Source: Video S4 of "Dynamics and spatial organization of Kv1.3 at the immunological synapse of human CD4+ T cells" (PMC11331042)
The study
The authors place primary human effector CD4+ T cells on a glass-supported lipid bilayer that mimics an antigen-presenting cell, and use live TIRF microscopy to follow the potassium channel Kv1.3 in the contact (the immunological synapse).

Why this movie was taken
It is the mature-synapse example, more than 15 min after contact, chosen because an ICAM1 ring and a CD58 corolla were already formed; a companion movie shows a contact just starting. The T cell expresses Kv1.3-YFP from electroporated mRNA. The bilayer carries labelled CD58 (ligand of T-cell CD2) and ICAM1 (ligand of LFA1), plus unlabelled anti-CD3 and CD80. Panels, left to right: Kv1.3 (green), CD58 (red), ICAM1 (blue), merge of the three, and interference reflection microscopy (IRM, grey), used to outline the whole cell-bilayer contact. Stated timing is 1.7 s per frame for 1.7 min; no clock is printed. Scale bar 5 µm.

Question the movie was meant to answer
Where is Kv1.3 within a mature synapse relative to the CD58 and ICAM1 regions, and does this change over time?

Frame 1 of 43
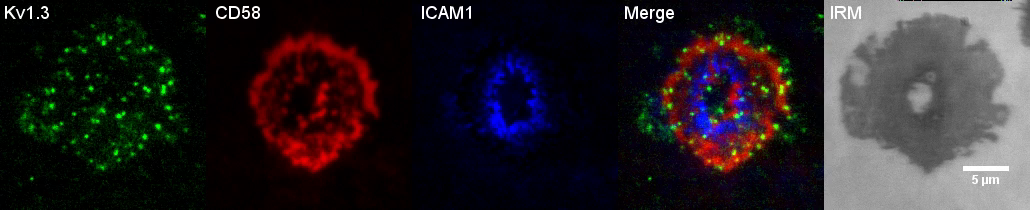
This effector T cell has built a mature synapse, and the experiment asks where it keeps Kv1.3 within it. From other work, anti-CD3 triggers the T-cell receptor and Ca2+ enters through store-operated channels; K+ leaving through Kv1.3 keeps the membrane negative enough to sustain that entry. Meanwhile, inward actin flow sorts receptors into zones. The labelled ligands reveal these zones because they are mobile in the bilayer and collect where T-cell receptors bind them: CD58 marks engaged CD2, ICAM1 marks engaged LFA1.

Here LFA1–ICAM1 adhesion forms a compact inner ring with short radial spikes, surrounded by the broad, scalloped CD2–CD58 corolla, with a smaller CD58 patch persisting inside the ICAM1 ring. By IRM, the cell adheres closely out past the corolla to a lobed, probably actin-driven lamellipodial edge. Near the centre the membrane lifts off the bilayer, perhaps over a cleft or shed vesicles.

Kv1.3 sits in discrete puncta over a dimmer haze. Many lie in or along the outer border of the corolla, others reach the periphery, and a few lie near the centre, so the channel is not concentrated in the ICAM1 ring. Puncta could be membrane clusters or vesicles near the membrane; one frame cannot distinguish these, and the channel is exogenously expressed.

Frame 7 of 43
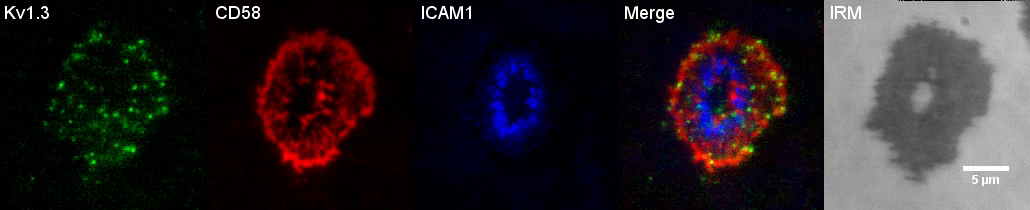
The T cell is pulling in its outer lamellipodium while its inner adhesions hold. Over roughly 10 s, the close-contact area falls from about 216 to 157 µm², shrinking almost to the corolla. The side lobe first notches, then breaks up and is gone by about two-thirds of the interval, and the opposite flank also withdraws. The ragged, toothed margin suggests that protrusion lost out to actomyosin pulling and retrograde flow, with adhesion lingering at points; IRM alone cannot show those forces.

The CD58 corolla and ICAM1 ring persist with only modest reshaping, so bound CD2 and LFA1 remain organized without the surrounding lamellipodium.

Kv1.3 outside the corolla largely disappears with the retreating membrane, leaving puncta mostly overlapping the corolla and its outer border. This may be channel drawn inward or membrane lifted beyond TIRF range, rather than active recruitment by CD2. Puncta rearrange too much between frames to follow most of them individually. An immobile spot on the bilayer beside the cell dims too, so the general YFP dimming is probably focus or bleaching rather than channel leaving the synapse.

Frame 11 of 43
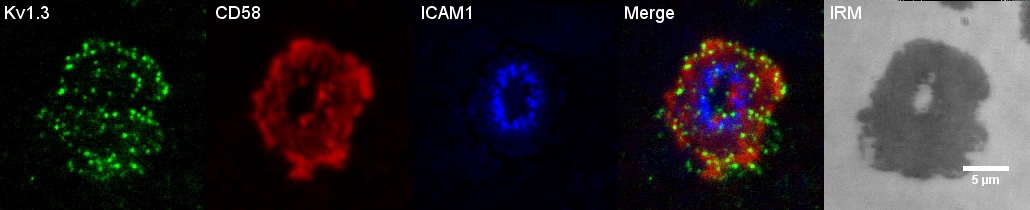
The T cell stops withdrawing and begins to re-cover the bilayer around the lower half of its synapse. The close contact changes only slightly over the first three steps, then in the last one gains broad flank lobes and a wider lower margin, recovering about 10 of the roughly 60 µm² it had lost. One lobe reaches about 2 µm farther. The whole synapse changes at this same step, including the ring and corolla, and another cell's edge appears above, so a recording pause is more likely than very fast protrusion.

This new contact already carries Kv1.3 puncta but little CD58. The channel probably arrives with the membrane, whereas CD2–CD58 must accumulate by diffusion and binding. That argues against CD2 being required to hold Kv1.3 at the edge. Other puncta still overlap the corolla and its border. The LFA1–ICAM1 ring tightens, its outer length falling from about 9.2 to 7.7 µm, perhaps as contraction draws bound LFA1 inward.

Kv1.3 puncta brighten, and an immobile spot off the cell brightens with them, so focus probably explains much of the earlier dimming. CD58 blurs simultaneously, so its lost fine texture is not firm evidence of corolla remodelling.

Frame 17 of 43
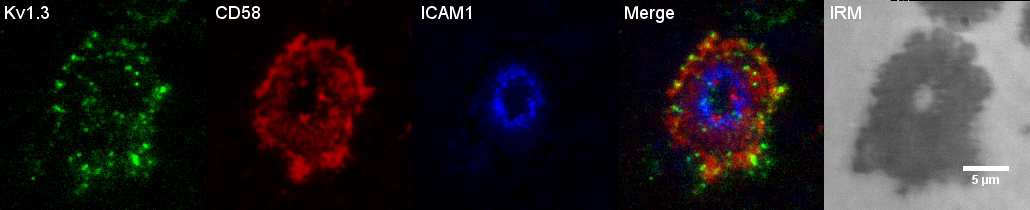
The T cell now holds its regained contact and extends it from about 164 to 190 µm², mainly at the lower margin, while its upper edge advances toward a neighbouring T cell whose own footprint is spreading. By IRM the new lower skirt persists. A small satellite of the central gap disappears and the gap itself rounds and loses contrast, so membrane there has probably settled closer to the bilayer.

The CD58 corolla does not follow outward: after a nominal 10 s most of the skirt still lacks it. My earlier explanation, a delay for diffusion and binding, is therefore weaker; perhaps little CD2 is available there, or inward flow keeps clearing CD2–CD58. Instead, CD58 has filled the corolla's formerly dim inner band, which was about half as bright as the rim before the re-spreading and is now nearly three-quarters as bright. This remains once the CD58 grains resharpen, so it is not just blur; CD2–CD58 probably occupies ground left by the tightened ICAM1 ring, which itself changes little here.

Kv1.3 puncta thin overall, more so across the inner corolla than along its outer border, forming an arc on one flank before larger, blurrier patches appear on that flank and below. This suggests a bias to the corolla border, through clustering or changing membrane height; late Kv1.3 blur makes true merging uncertain.

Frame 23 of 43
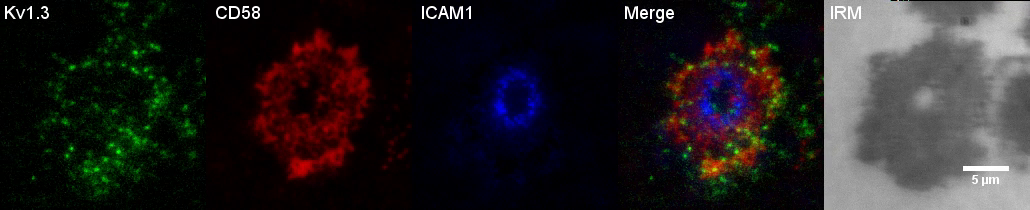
The T cell is evening out its contact into a broader, rounder footprint while its inner zones slowly reorganize. By IRM, the upper flank away from the newcomer fills out and the lower corner retracts, while total contact also grows, from about 190 to 211 µm² before other cells complicate the outline. Late on, another T cell spreads up to the opposite flank. Its edge advances about 3 µm in a nominal 1.7 s; the rest of the field changes no more than usual, so this is probably overhanging membrane settling rather than a recording gap. The two briefly seem to touch, then a narrow paler band lies between them.

The CD58 spots along the inner side of the ICAM1 ring fade into the surrounding signal, so that central CD2–CD58 pool disperses, bleaches or is removed. The ICAM1 ring itself tightens a little further, from about 4.8 to 4.2 µm between its crests. The corolla becomes more broken and petal-like, perhaps as CD2–CD58 clusters separate, yet the lower skirt remains mostly CD58-poor. That favours limited CD2 or inward clearance over simple delay.

Kv1.3 first beads the corolla's outer border on both flanks, then looks more diffuse and concentrates in the lower corolla, with less in the skirt and very little in the ICAM1 ring. The patches I noted earlier resolve into separate puncta, so they were probably blur rather than merging. The bias to the corolla border persists, but its pattern is fluid.

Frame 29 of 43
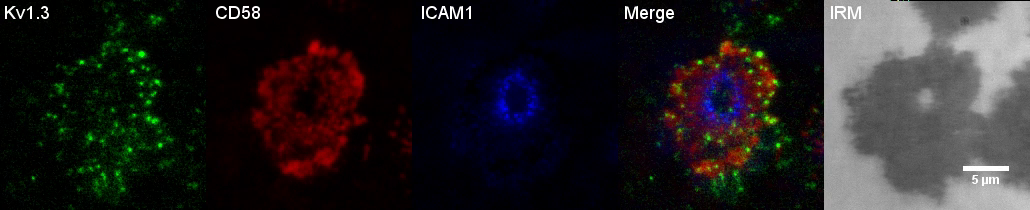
The mature synapse keeps its order of zones while the T cell's edge remodels beside its neighbours. At the first step the edges, the neighbours and the inner zones all shift at once, so time was probably lost there. By IRM the pale band on the near flank then appears as a bright wedge above, with the two contacts meeting below it; that lower junction stays closed while the wedge changes shape. A broad bridge to the upper neighbour also appears and then narrows. More gradually, the far flank spreads outward in lobes, the lower corner withdraws and the base narrows, so the footprint is redistributed rather than simply enlarged. IRM shows abutting footprints, not membrane fusion or signalling between cells.

The CD58 corolla stays broad and its lower petals look more compact, perhaps through CD2–CD58 clustering. The ICAM1 ring keeps tightening, to about 3.8 µm between crests, and the central gap is smaller than before, so the synapse centre is contracting or settling. Scattered CD58 spots under the side neighbour suggest that it is engaging ligand too.

Kv1.3 puncta sharpen abruptly, then gradually soften, probably with focus or membrane height. They repeatedly mark the corolla's outer border, with a bright group at its upper near-side corner for several frames, and fewer lie in the CD58-poor lower skirt. The border bias therefore outlasts edge remodelling, though puncta beyond this flank may belong to the neighbour.

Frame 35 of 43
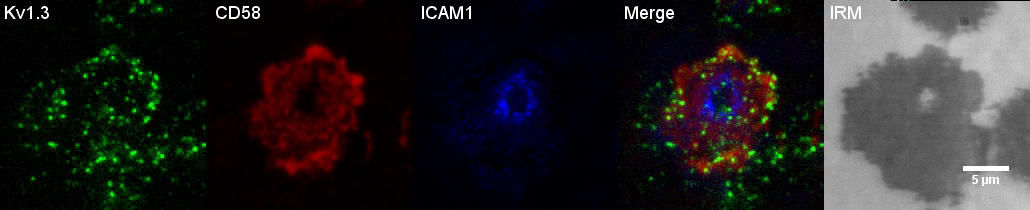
The T cell rounds out its footprint while contact with its neighbours loosens. The first step again shifts every zone a little, so a short pause is possible. By IRM, the narrowed base refills into a broad lower margin and the bridge to the upper neighbour thins and parts. The side neighbour's facing edge turns patchy and partly withdraws, so abutment was transient, as expected of independently ruffling edges.

The corolla does not widen with the new membrane, again uncoupling edge spread from CD2–CD58 accumulation; its fine texture softens, probably with focus. The ICAM1 ring tightens slightly further but thickens on its lower flank on the far side from that neighbour, where faint ICAM1 extends outward, perhaps LFA1 engaged more weakly there. The central gap becomes irregular and ends somewhat smaller, so parts of the membrane there are probably settling toward the bilayer.

Kv1.3 brightens early as sharp puncta, including the bright group at the upper near-side border, which then breaks into beads. It ends beaded along the upper and near-side corolla border, with some in the CD58-poor far flank and scattered below. Fewer lie within the ICAM1 ring. The channel's bias to the corolla border therefore persists while individual puncta keep rearranging; those toward the side neighbour cannot be assigned confidently to this cell.

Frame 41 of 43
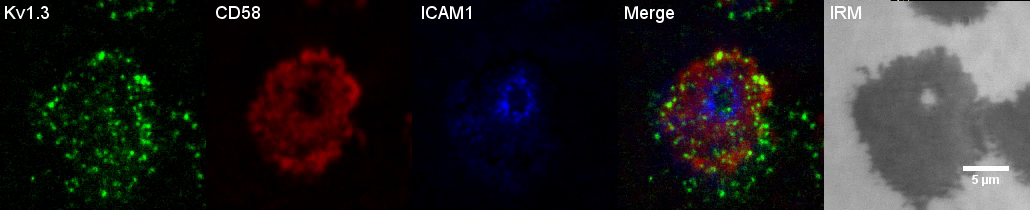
The T cell draws in its far flank and lower corner while its inner synapse holds. By IRM, the lobes are trimmed stepwise into a finely toothed margin and the footprint tapers toward its base. As in the first withdrawal, contractile pulling probably outpaces protrusion, with adhesion lingering at the teeth. The side neighbour's patchy edge refills and abuts the lower near flank again, so this contact is repeatedly made and lost.

The CD58 corolla barely changes width as the edge retreats, and the ICAM1 ring stays compact. Faint ICAM1 persists outside the ring on the far lower side, supporting a weaker outer LFA1 zone. The central gap is nearly halved and split partway through, then reopens and rounds, so membrane there moves down and up again.

While the gap is smallest, a few Kv1.3 puncta appear inside the ICAM1 ring, probably because membrane carrying them comes within TIRF range; in related work, channel reaching the centre is endocytosed there (PMC13222920). Elsewhere, puncta end up closer to the corolla on the shrinking far flank and form a column along its near-side border. A bright group higher on that border forms partway through and then stays in place. The bias to the corolla border persists while its pattern changes within single frames; retreating membrane may carry channels inward, though continuous tracks are not resolved.

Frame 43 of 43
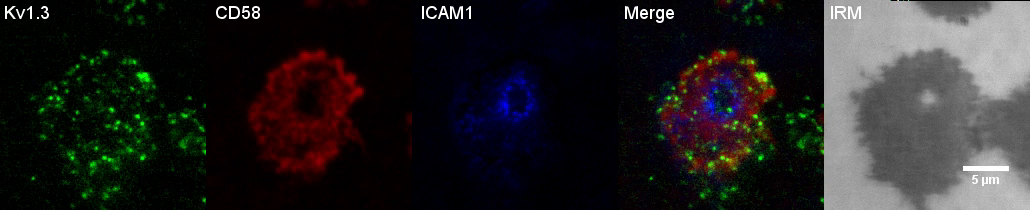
The T cell's mature synapse holds steady in these last few seconds, while Kv1.3 is what rearranges most. By IRM the far flank is trimmed a little further, leaving fine teeth. The CD58 corolla, compact ICAM1 ring and central gap barely change, so engaged CD2 and LFA1 stay in place.

The Kv1.3 column along the near-side corolla border breaks up over two steps, and scattered puncta become prominent in the lower corolla and CD58-poor skirt. This could be lateral movement, vesicles entering and leaving TIRF range, or membrane height changes. The bright group at the upper near-side border, in place since a few frames earlier, persists throughout, so some accumulations outlast the surrounding turnover, perhaps as a membrane cluster or tethered vesicles.

Across the movie, Kv1.3 puncta are densest in the outer micrometre or so of the corolla, about twice as dense as in the ICAM1 ring and centre. The CD58-poor membrane beyond the corolla holds puncta too, but on the far and lower sides no more densely than the ring. The stable feature is thus a preference for the corolla's outer rim, built from fluid puncta. The movie does not test whether this placement affects Ca2+ signalling.

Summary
This T cell holds a mature synapse of engaged adhesion receptors inside a restless membrane edge. LFA1–ICAM1 forms an inner ring and CD2–CD58 a surrounding corolla, while actin probably drives the lamellipodial margin. Times assume 1.7 s per frame; 43 frames then span about 71 s, not the stated 1.7 min. Cell edges, inner zones and neighbours all jump together at frames 10–11, 23–24 and less strongly 29–30, so time was probably lost there.

The outer edge withdraws almost to the corolla by 10 s (frame 7; contact 216 to 157 µm²). It starts to re-cover the bilayer with a jump at 17 s (frame 11), then spreads gradually to about 211 µm² by frame 21. A largely CD58-poor lower skirt forms and is later remodelled. An upper neighbouring T cell appears from about 17 s and a side neighbour from about 36 s, and both make and lose contact with this cell while its far flank expands, then retracts. Meanwhile the ICAM1 ring tightens, from about 9.7 to 6.4 µm in outer length and 5.6 to 3.4 µm between crests. CD58 fills the corolla's inner band, and the CD58 spots at the ring's inner side fade. Kv1.3 puncta keep rearranging, mostly over the corolla.

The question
Kv1.3 is densest along the outer rim of the CD58 corolla: about 5.6 puncta per 10 µm² in its outer 1.2 µm, against 3.3 in the inner corolla and 2.7 in the ICAM1 ring and centre. Rim density exceeds ring-and-centre density in every frame. CD58-poor membrane beyond the corolla also carries puncta, but only about 1.9 per 10 µm² on the far and lower sides, so the preference is for the corolla rim rather than the whole periphery. Frames 1, 11, 35 and 43 show this best; frame 23 agrees but is more diffuse. The bias persists while puncta change, with no sustained move toward the ring.

The movie answers location fairly clearly for this one cell, but dynamics only partly. Few puncta can be matched between frames, focus and membrane height alter them, neighbours complicate one flank, and the channel is exogenously expressed. Other cells need the same count.

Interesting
First, the ICAM1 ring tightens and the central gap shrinks (about 4.2 to 1.9 µm²), CD58 takes over ground near the ring, and the footprint and corolla become lopsided around it (frames 1, 23, 43). The synapse may be contracting centrally and losing symmetry, perhaps before migration; in mouse T cells, symmetry breaking follows loss of WASP-driven, myosin II-based tension (PMC7049817). Shrinkage is fairly certain, since crest spacing does not depend on brightness; the cause is a guess. Longer imaging with an actin reporter, and myosin II inhibition, would test it.

Second, the regained skirt carries some Kv1.3 but little CD58, from frame 11 onward. Kv1.3 may reach the edge without CD2 engagement, though the lower density there leaves room for the corolla to retain it. Confidence is moderate, since CD2 itself is unlabelled. Imaging CD2 alongside Kv1.3, and omitting CD58 or blocking CD2, would test this.

Third, a bright Kv1.3 group at the upper near-side corolla border outlasts surrounding turnover in frames 38–43, about 8 s; a similar group sat nearby in frames 26–31. It could be a tethered membrane cluster or docked vesicles; confidence is low. Faster TIRF, FRAP and a surface-accessible Kv1.3 tag would distinguish them.

